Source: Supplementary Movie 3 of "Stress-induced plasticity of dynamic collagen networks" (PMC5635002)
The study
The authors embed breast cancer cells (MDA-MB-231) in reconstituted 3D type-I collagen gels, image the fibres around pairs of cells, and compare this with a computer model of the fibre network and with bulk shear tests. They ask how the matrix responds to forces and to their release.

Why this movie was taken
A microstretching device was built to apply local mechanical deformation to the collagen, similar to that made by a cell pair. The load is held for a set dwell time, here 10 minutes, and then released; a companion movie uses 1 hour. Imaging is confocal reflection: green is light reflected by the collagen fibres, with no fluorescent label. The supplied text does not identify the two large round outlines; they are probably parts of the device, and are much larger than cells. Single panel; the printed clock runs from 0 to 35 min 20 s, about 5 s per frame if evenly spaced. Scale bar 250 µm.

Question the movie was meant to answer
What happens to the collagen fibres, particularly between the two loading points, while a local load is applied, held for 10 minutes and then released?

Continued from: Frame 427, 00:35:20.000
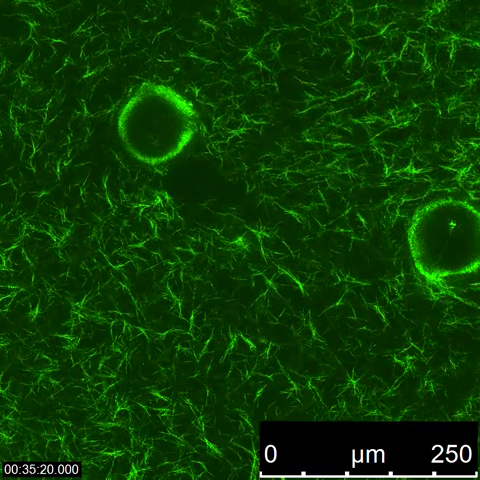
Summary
This cell-free-looking type I collagen gel carries force through fibres joined by weak contacts. It rests until about 3:30, with mixed fibre directions and some sideways bias above the line joining the probes. A slight sideways pull comes first; from 4:30 to about 17:30 the left probe moves outward and sideways, so the network is stretched and sheared. Scattered fibres turn and straighten into a tension-bearing band, clear by 10:00 and kept through the hold, with fibre order about two and a half times its resting level. Distant fibres stay randomly oriented although they too are drawn outward. Small device-like steps continue until 24:20, when separation has risen from about 373 to 437 µm, and release begins after about 26:10. Stretch is removed first, then most shear. The network follows until 28:50, but then lags: at 33:00 the upper sheet still lies nearly 30 µm from its starting place. At 33:10 it jumps back within 10 s while both probes are still. By 35:20 the long strands are gone and the original fibres are recognisable again. The probe ends about 14 µm from its start, with separation about 10 µm shorter. After a blank frame the clock resets and the same footage is replayed; it is not a further loading cycle.

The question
The movie answers partly. Loading aligns and straightens fibres between the probes (10:00–26:10), and the band persists through the hold. Fibre order then falls with unloading: about half of the gain is left at 29:40, a quarter at 32:30 and a tenth at 35:20, when the network is close to its original arrangement. The response after 10 minutes is therefore largely elastic, but delayed, since much of the displacement was held until one abrupt recoil. What held it, and whether refocusing contributed to that jump, cannot be seen. Changes of imaged depth from about 6:30 to 33:10, the probe's final offset and the absence of force readings prevent quantifying small plastic changes. The companion 1-hour movie shows the same field and ends with nearly half of its gain in fibre order and a displacement of about 40 µm still present in the upper network. That fits more retention after longer load, but its stretch was larger and it ends without a comparable recoil. In other work, force-driven unbinding of crosslinks leaves irreversible remodelling in collagen within minutes [PMC6472805].

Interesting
1. The aligned band forms beside the fibre-poor gap, within matrix already biased sideways. Gaps and initial texture may choose the force path, as pores might between cells. Moderately sure of the association, not of cause. Test by cutting similar gaps with a laser in isotropic gels, or reversing the pull direction.

2. Fibres above the band move as a connected sheet, outward and sideways, while those beyond the gap move about a third as far and almost purely outward. Displacement may therefore reach much farther than visible realignment, and cells could be moved without meeting aligned fibres. Fairly sure of the unequal motion; cause uncertain. Test with embedded beads and 3D displacement maps.

3. The network stays displaced after the probe has returned, then recoils all at once. Stored strain may be locked by temporary contacts, or by adhesion to the device, until one gives way. Sure of the jump, because the same fibres are seen before and after; low confidence in its cause. Test by withdrawing the probe completely, imaging z-stacks through release, and comparing dwell times in crosslinked and untreated gels.

